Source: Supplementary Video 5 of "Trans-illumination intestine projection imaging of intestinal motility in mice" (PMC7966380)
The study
The authors build a near-infrared system for imaging the intestine in living mice. A strongly absorbing contrast agent (BNc micelles) is given by gavage, 808 nm light is shone through the body, and filled intestine appears as a shadow. A microlens (light-field) version refocuses each single camera frame to different depths to give a volume.

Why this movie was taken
It is the time-lapse example for the 3D version, used on anaesthetised, fasted adult female Swiss Webster mice; the related experiment was about 1 h after gavage. One panel: a 3D rendering, in a wireframe box, of what the paper calls two sections of intestine. The surfaces mark contrast-filled intestine, not the wall itself. Colour runs from dark blue (top of box) to dark red (bottom) and probably codes depth; no key is given. Lateral field of the system is at most 33 x 33 mm; axial resolution is coarse (about 4-6 mm). No clock or scale bar; the frame interval for this movie is not stated (single-colour imaging was generally 15 Hz).

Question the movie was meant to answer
Does the shape of the contrast-filled intestine change over time in three dimensions, and if so where and in which directions?

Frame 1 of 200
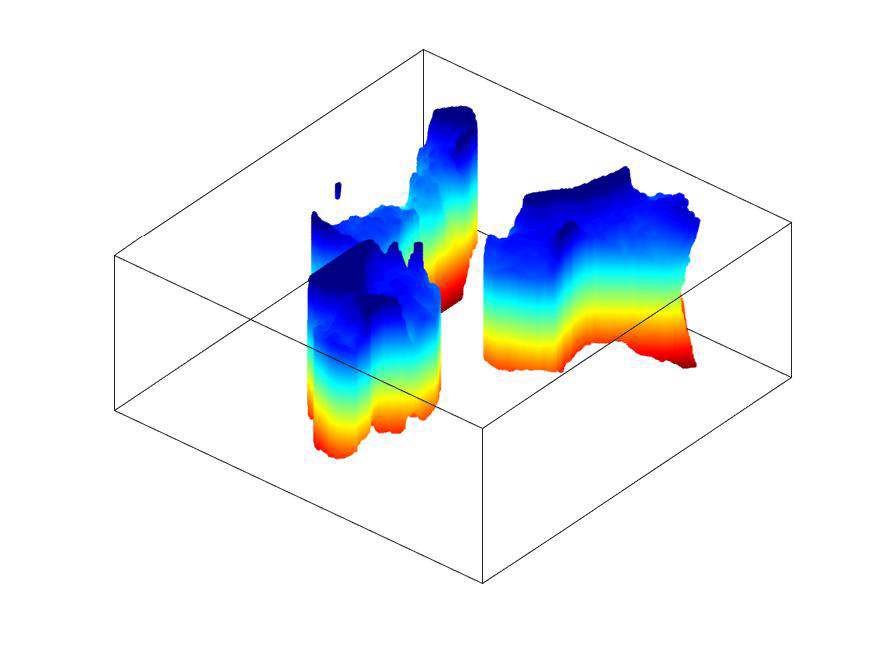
The system is the gut of a living, anaesthetised mouse, seen through the BNc micelles filling its lumen, so these surfaces are casts of the contents and not the wall. Around those contents lie an inner circular and an outer longitudinal layer of smooth muscle. Interstitial cells of Cajal pace them with slow waves, tens per minute in mouse small intestine, and enteric neurons decide which waves become contractions. From other work, circular contraction narrows the lumen, either locally to mix contents (segmentation) or as a travelling ring that propels them (peristalsis), while longitudinal contraction shortens the segment. The movie asks whether such activity reshapes the filled lumen in depth as well as laterally.

At the start, contrast fills two separate sections. One is an elongated, uneven section, with two bulky ends joined by a lower stretch that probably holds less contrast or is partly narrowed. The other is broader and more continuous, with a bend along its side. The gap between them may be empty or contracted bowel, or simply loops lying apart. The steep, wall-like sides partly reflect axial blur of 4–6 mm, wider than a typical mouse small-intestinal loop, so height is not lumen diameter. A single frame cannot separate contraction from resting anatomy; these shapes are the baseline.

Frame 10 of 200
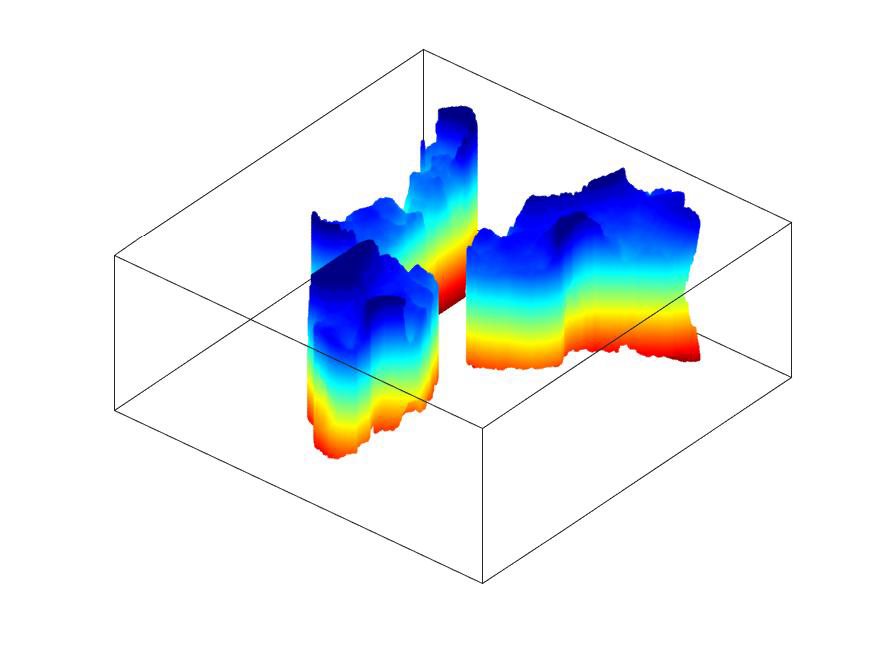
The broader section is filling at its inner end: its contents advance into the gap toward the elongated section, slowly at first and then clearly by the end of the interval. Its outer end stays nearly in place, so the cast has lengthened and reshaped rather than the whole loop sliding, as breathing might cause. The indentation along its flank also becomes shallower, while the upper rim opposite turns lower and more ragged. Probably the circular muscle at the inner end is relaxing and accepting contents pushed from elsewhere in the loop, though I see no contraction ring that would identify peristalsis or segmentation. The advance spans nearly the full depth, but axial blur would make a lateral change look that way, so it is not evidence of separate motion in depth.

The elongated section keeps its two ends and low middle stretch. Its small peaks and the detached speck disappear, more likely thin contrast crossing the rendering threshold than muscle activity.

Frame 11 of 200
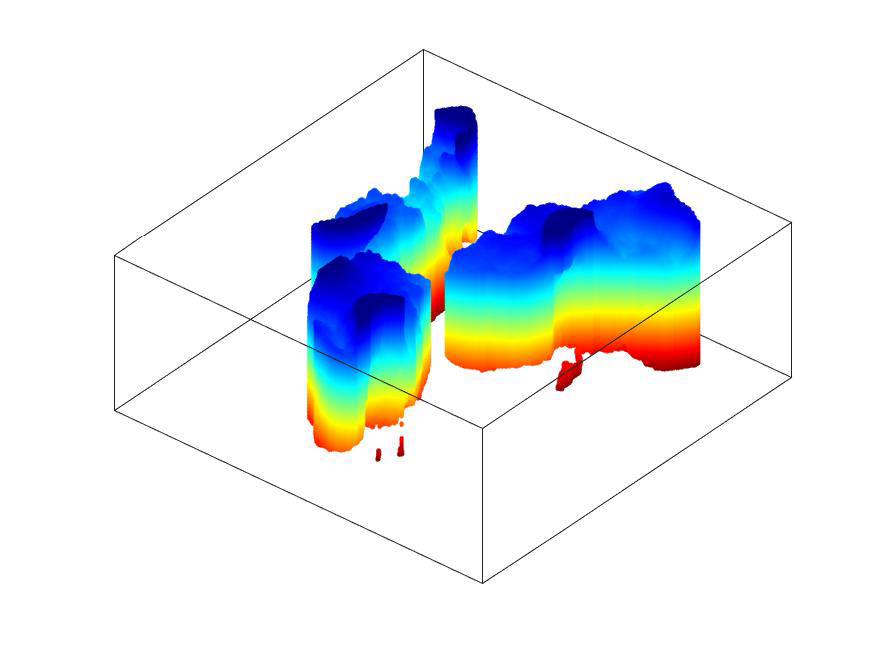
Both filled sections jump together in this single step, nearly three times the size of the step before and several times the earlier ones, so movement of the whole gut, such as a breath, explains it better than local muscle. The gap more than halves, but the two faces bordering it shift the same way, away from the broader section's outer end, as sideways displacement would produce; the broader section's inner end simply shifts further. The slow advance before this step remains the better evidence that contents are entering a relaxed segment, and no contraction ring is visible behind it.

The outer end does not settle that choice as I suggested: its notch fills to a flat face, which may be the edge of the reconstructed volume, so a fixed end cannot rule out sliding.

In the elongated section, the far end loses its deepest part in the same step, while the low middle stretch persists. New deep fragments appear beneath both sections at once, which fits displacement or contrast crossing the rendering threshold better than two loops contracting in depth. The unknown frame interval prevents matching this step to a breath or a slow wave.

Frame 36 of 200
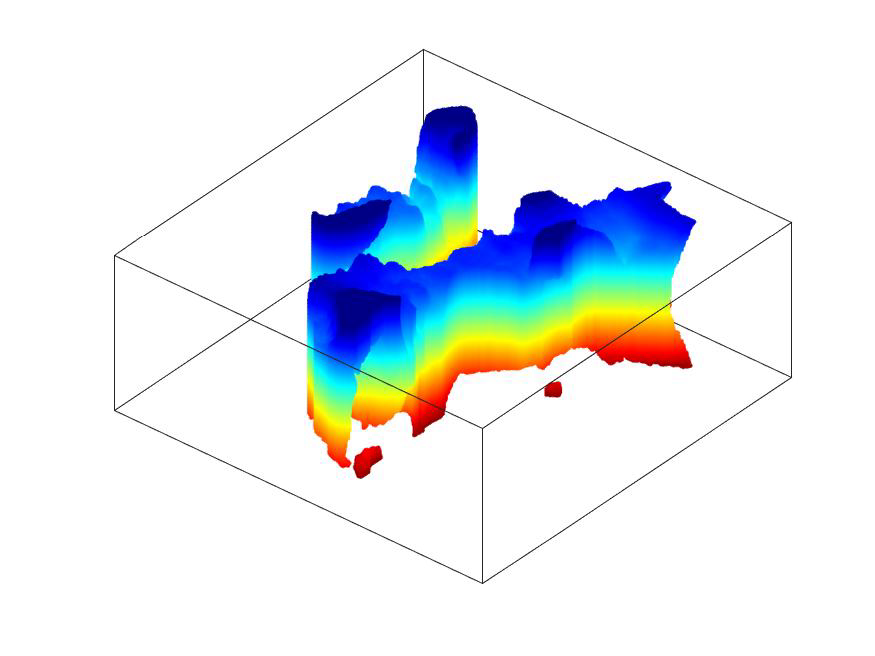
The broader section's contents meet the elongated section's near end within two frames, while the whole-volume jump is still running, and the contact then holds. Displacement may have brought them together, but it does not explain contact that outlasts the jump. Most simply, contrast fills a previously empty or contracted stretch whose circular muscle has relaxed. Two separate loops pressed together would also merge at this resolution, so a shared lumen is not proven.

In the calmer middle of the interval, the elongated section's far end thins beside its peak and then refills. This slow, reversible narrowing while the rest of the cast changes little fits local contraction and relaxation, though thin contrast crossing the rendering threshold could mimic it. The broader section's outer end also starts to draw inward before the next jump, reopening the notch; contents may be leaving it, or the loop may be sliding.

A second whole-volume jump follows, in the last five frames. Deep fragments break off beneath both sections, the broader section's shallow rim sinks, the outer notch deepens at mid-depth, and the far end broadens, all together and already subsiding at the end. A brief, repeated, shared movement suggests breathing, so these late changes should not be credited to local muscle. No travelling ring is visible.

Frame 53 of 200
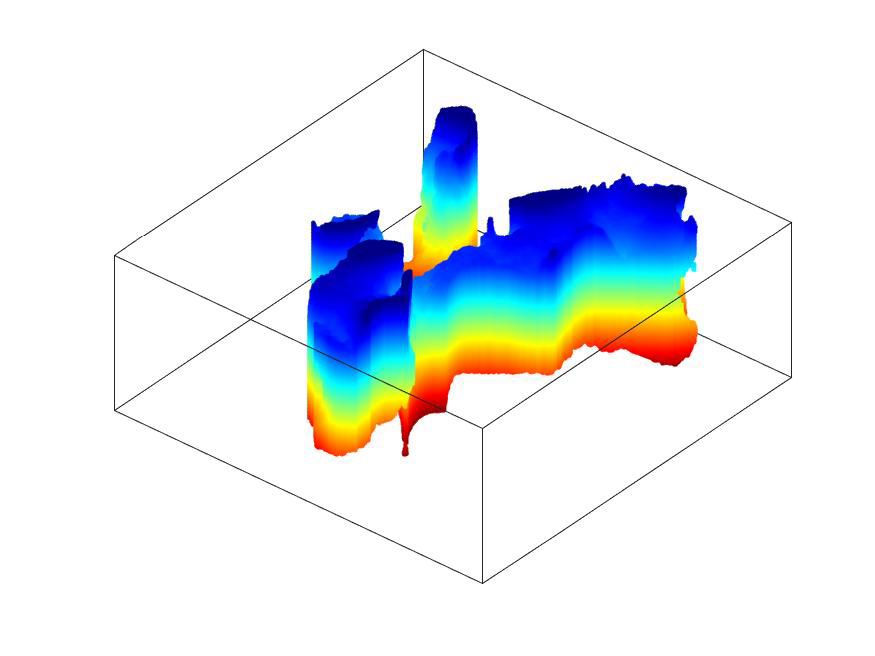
The elongated section is losing contrast from the stretch joining its two ends. Its upper surface falls mainly over about five frames in the second half of the interval, until open space separates the ends above a deep remnant. The rest of the cast is nearly steady then, with no whole-volume jump, so this sustained loss over a short length is the best candidate so far for circular muscle squeezing the lumen nearly shut. Passive draining or thinned contrast below the rendering threshold would look similar. The apparent drop in depth may itself be narrowing, given the axial blur.

The near end's deep margin fills out and the broader section's outer rim rises within the first few frames, as the earlier jump subsides. These are probably the gut returning to its place, and neither supplies evidence that squeezed contents were received there. The near end still touches the broader section, but a sharper crease now marks the junction, leaving open whether these are two abutting loops.

The broader section's outer notch partly refills late, well after the jump, so that emptying was reversible. A single narrowing that stays put fits segmentation as well as peristalsis; I see no travelling ring.

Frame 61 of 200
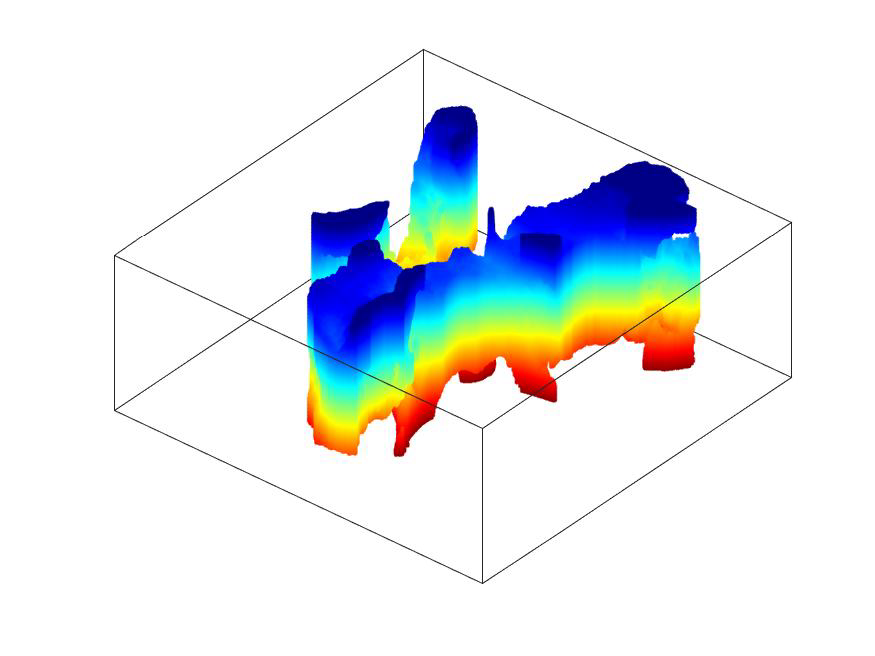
The broader section's outer end fills while its inner half loses contrast. The outer notch closes to a flat face within a few frames and the rim beside it rises to a smooth dome, while the elongated section changes little. This local filling fits circular muscle relaxing, though a loop sliding past the volume's edge could also produce it. The inner upper shoulder breaks up and falls over the later frames, so contents may be shifting outward, but no travelling ring shows this.

Partway along the flank, shallow and deep extensions appear at nearly the same lateral position and persist. Locally stronger contrast spread by axial blur explains this pairing better than gut moving both ways in depth.

The last step is another whole-volume jump. In it the outer face is cut back at mid-depth, the elongated section's far end broadens at its base, the near end's crown sinks and the narrowed stretch appears partly refilled. Changes shared by both sections in one frame fit a breath or body movement, so this apparent reversal does not yet show that the squeezed stretch has relaxed.

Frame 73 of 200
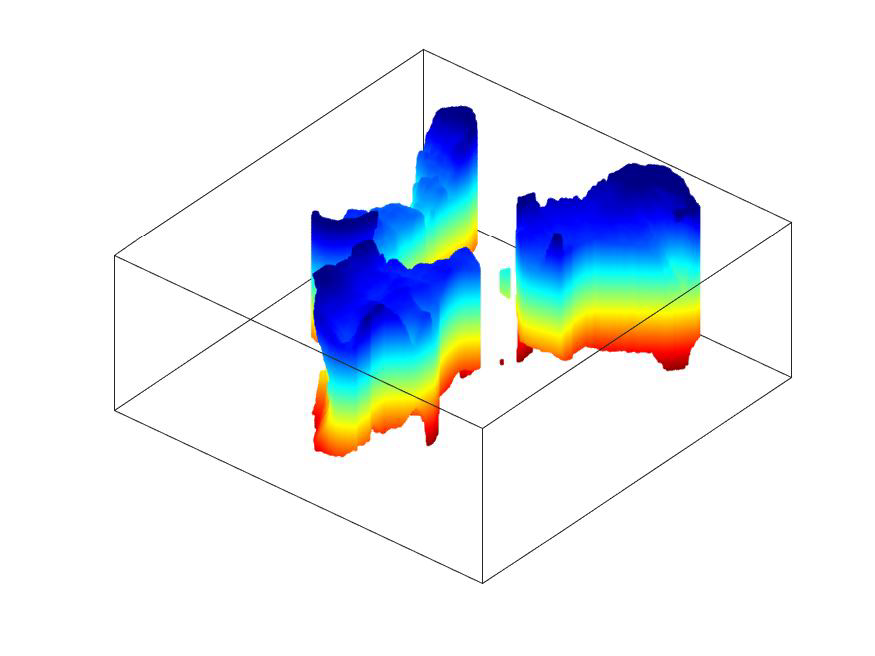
The broader section's contents split in two, which would need circular muscle to close the lumen over a short length, or thin contrast to fall below threshold. The cast parts within two frames, where its inner half had been thinning, but also in the middle of the whole-volume jump, so displacement may have completed the cut. The break opens within the outer part of the gap seen at the start, so the same narrow stretch may have emptied again.

The division outlasts the jump and does not stay still. The outer piece draws back quickly and the inner piece follows more slowly, so the gap widens to nearly twice its opening width and its centre moves outward by about that width. This drift could be a slowly travelling constriction, neighbouring stretches contracting in turn, or sliding loops; one passage cannot decide, and it weakens a purely stationary segmentation. The outer face, cut back by the jump, closes again. The full-depth cut may simply reflect axial blur.

The inner piece stays joined to the elongated section while the crease softens, modestly favouring a shared lumen there. The elongated section's narrowed stretch refills, partly during the jump but mostly later, until its ends rejoin at a shallower level. That later part supports contraction followed by relaxation over one-way draining.

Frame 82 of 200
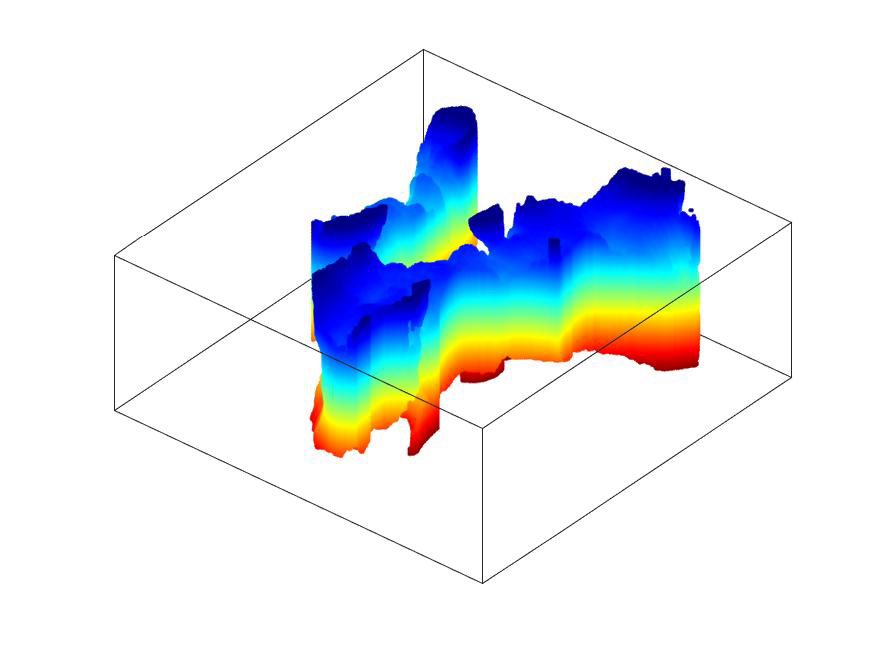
The circular muscle at the constriction is probably relaxing, because the two parts of the broader section rejoin. The gap narrows slowly, then closes across most of its depth two frames before the end, while the rest of the cast is still steady, so no whole-volume jump is needed to explain it. The inner piece does most of the advancing and the outer piece's facing edge barely moves, so contents are probably re-entering mainly from the inner side, though the outer dome sinks and roughens and some may return from there too.

The closure lies outward of the place where the break opened, by more than the break's opening width. The low-contrast stretch has therefore crept outward through its whole life. That is the first hint of a travelling constriction, although adjacent contraction sites, thresholding or loop sliding could look alike, and mixing would be served either way.

A new whole-volume jump starts in the last frame: the outer face begins to be cut back, shallow and deep blocks appear, and the crease against the elongated section sharpens. These shared changes say little about muscle, and whether the two sections share a lumen stays open. The elongated section's reopened stretch stays filled.

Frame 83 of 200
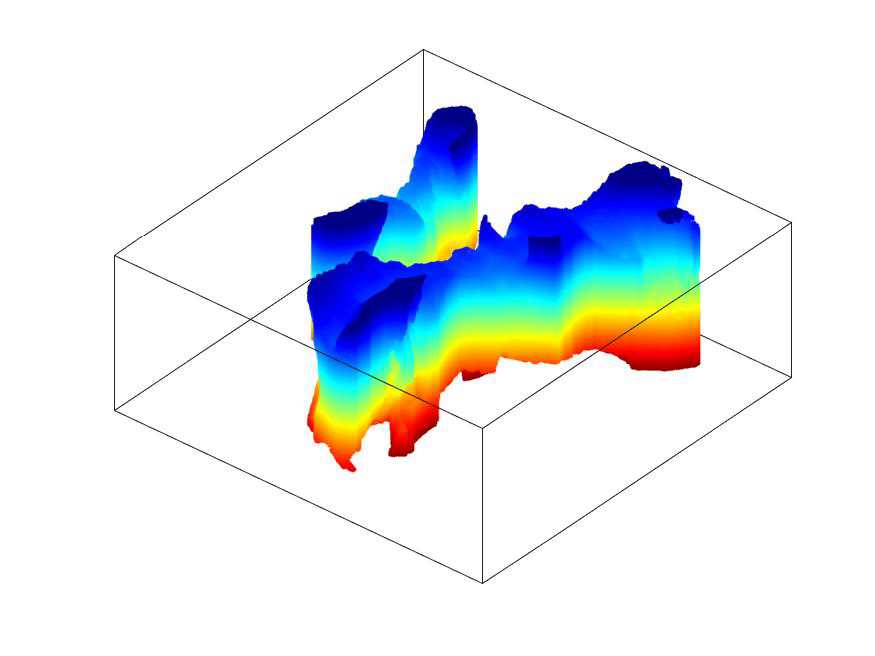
The whole gut is in the middle of another brief jump, because this single step changes both sections at once and is among the largest so far. Jumps like it have now come four times, 21 to 28 frames apart, each with deep contrast appearing beneath both sections. Such a recurring, shared movement is probably breathing; in other work, breathing displaces abdominal organs of mice by millimetres (PMC10164931). Slow waves can recur at similar rates, but they would not be expected to move two sections in the same frame.

The broader section's lumen stays open at the former constriction, so the rejoining survives the displacement, which supports circular muscle relaxation. Its outer crown rises slightly and smooths, the shallow flap on its rim vanishes and the block on its flank widens. In the elongated section, the near end gains deep contrast beside the crease and a small shoulder next to the far end disappears, while the joining stretch stays filled. I would credit none of these to muscle from this step alone, and the crease still leaves a shared lumen unproven.

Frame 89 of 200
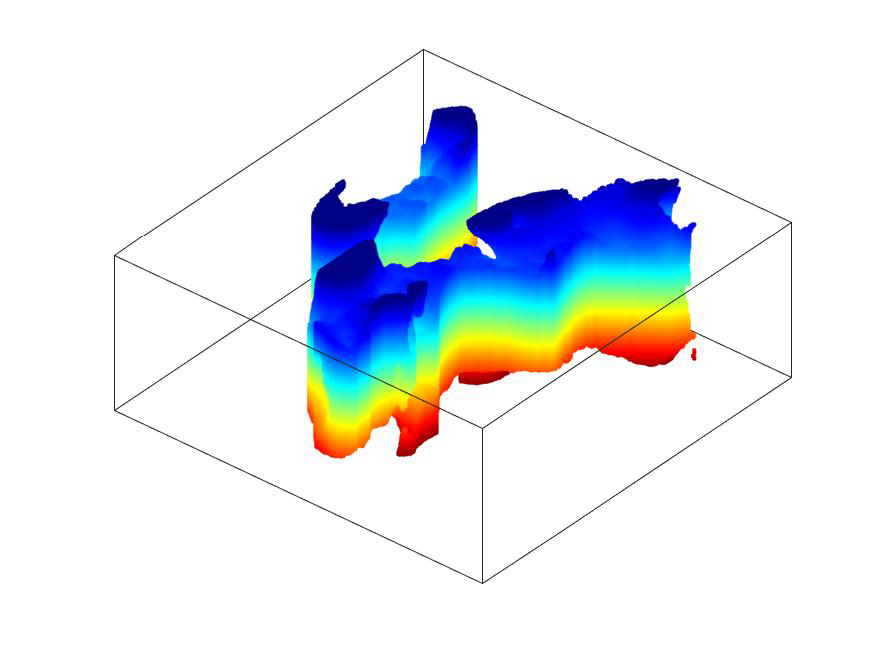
The gut settles after the jump, and the broader section then probably loses contents from its outer end. In the first two or three frames the deep fragments shrink, the shallow spur on the rim returns where it stood before, and the elongated section's near end rounds off its ragged base. Their shared timing makes them recovery from displacement. The spur then keeps growing into a broad shelf, beyond its size before the jump, while the outer crown flattens and the outer face retreats and becomes ragged, mostly in the last few frames when the elongated section is nearly still.

Circular muscle squeezing the outer end while the inner segment stays relaxed would produce that later pairing, and the former constriction is open for contents to pass. However, much of the shelf's growth overlaps the settling, and sliding of the loop or faint contrast crossing threshold remains possible. The shelf overhangs empty space, so it need not be separate bowel, and no travelling ring is visible.

In the elongated section, the joining stretch stays filled and the crease persists, so continuity between the sections remains unresolved.

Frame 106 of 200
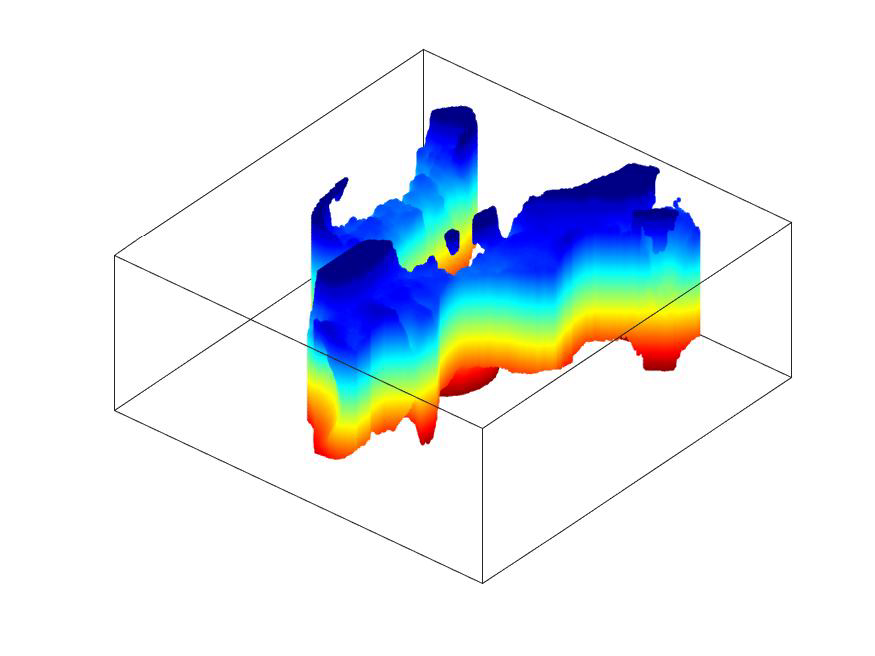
The broader section's outer end empties further, then refills, most simply because circular muscle there contracts and then relaxes. Its face stays ragged and opens briefly at depth, recovers quickly over a few frames to a nearly flat surface, and gains a deep plug at the end. The former constriction stays open, so this cycle does not re-divide the lumen. The face may still be the volume's edge, leaving loop sliding possible.

The shallow shelf survives until the outer end has begun refilling, then erodes from its inner tip into isolated pillars. It therefore cannot have supplied the first refill, which weakens my earlier picture of simple inward and outward exchange. Such fragments suggest contrast near threshold.

In the elongated section, the near end's inner rim and part of the joining stretch sink, perhaps renewed narrowing, while the front crown broadens. The crease softens late as a flap beside it disappears, but contact still does not prove a shared lumen. I see no travelling ring.

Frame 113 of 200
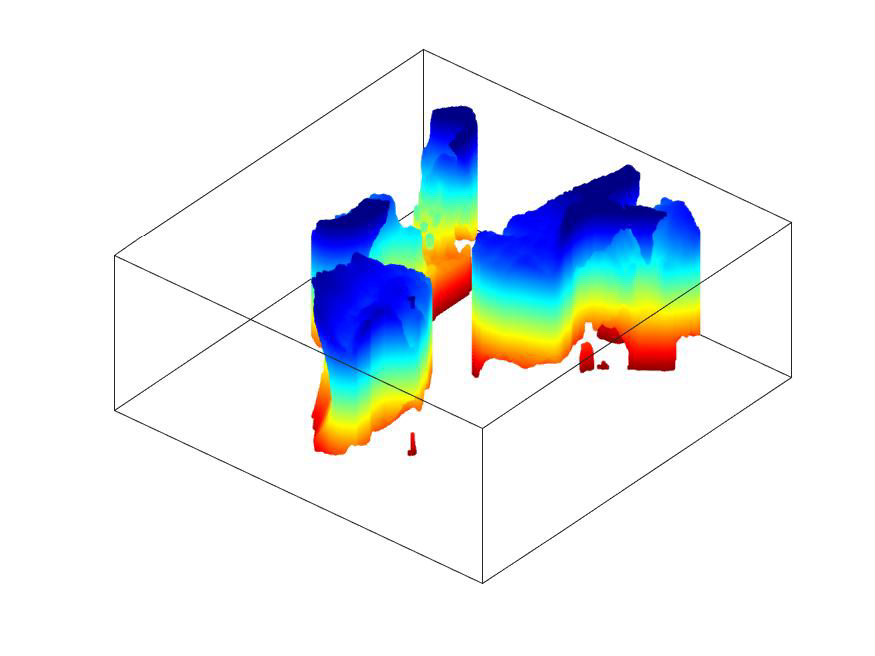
Circular muscle has probably closed the broader section's lumen again, near its inner end. After thin contrast there is lost above and below, the cast separates through its full depth in a single frame step, several frames before any whole-volume jump, and stays divided. So abrupt a cut probably means thinning contents crossed the rendering threshold, and axial blur would extend it in depth. The break opens at almost exactly the place where the first division opened, which is the best evidence so far for a stretch that narrows repeatedly. At first the gap widens gently from both sides, mainly as the inner stub shortens.

Another jump then dominates the last two frames. Both faces of the gap shift the same way, toward the elongated section, so this is displacement of the loops and not a moving constriction. The joining stretch beside the elongated section's far end sinks in the same frames, leaving a deep remnant, as the shallow rims and the deep contrast beneath the broader section change abruptly. Renewed squeezing of that stretch is possible, but its timing ties it to the jump. Separation of two abutting loops, instead of closure of one lumen, also remains possible.

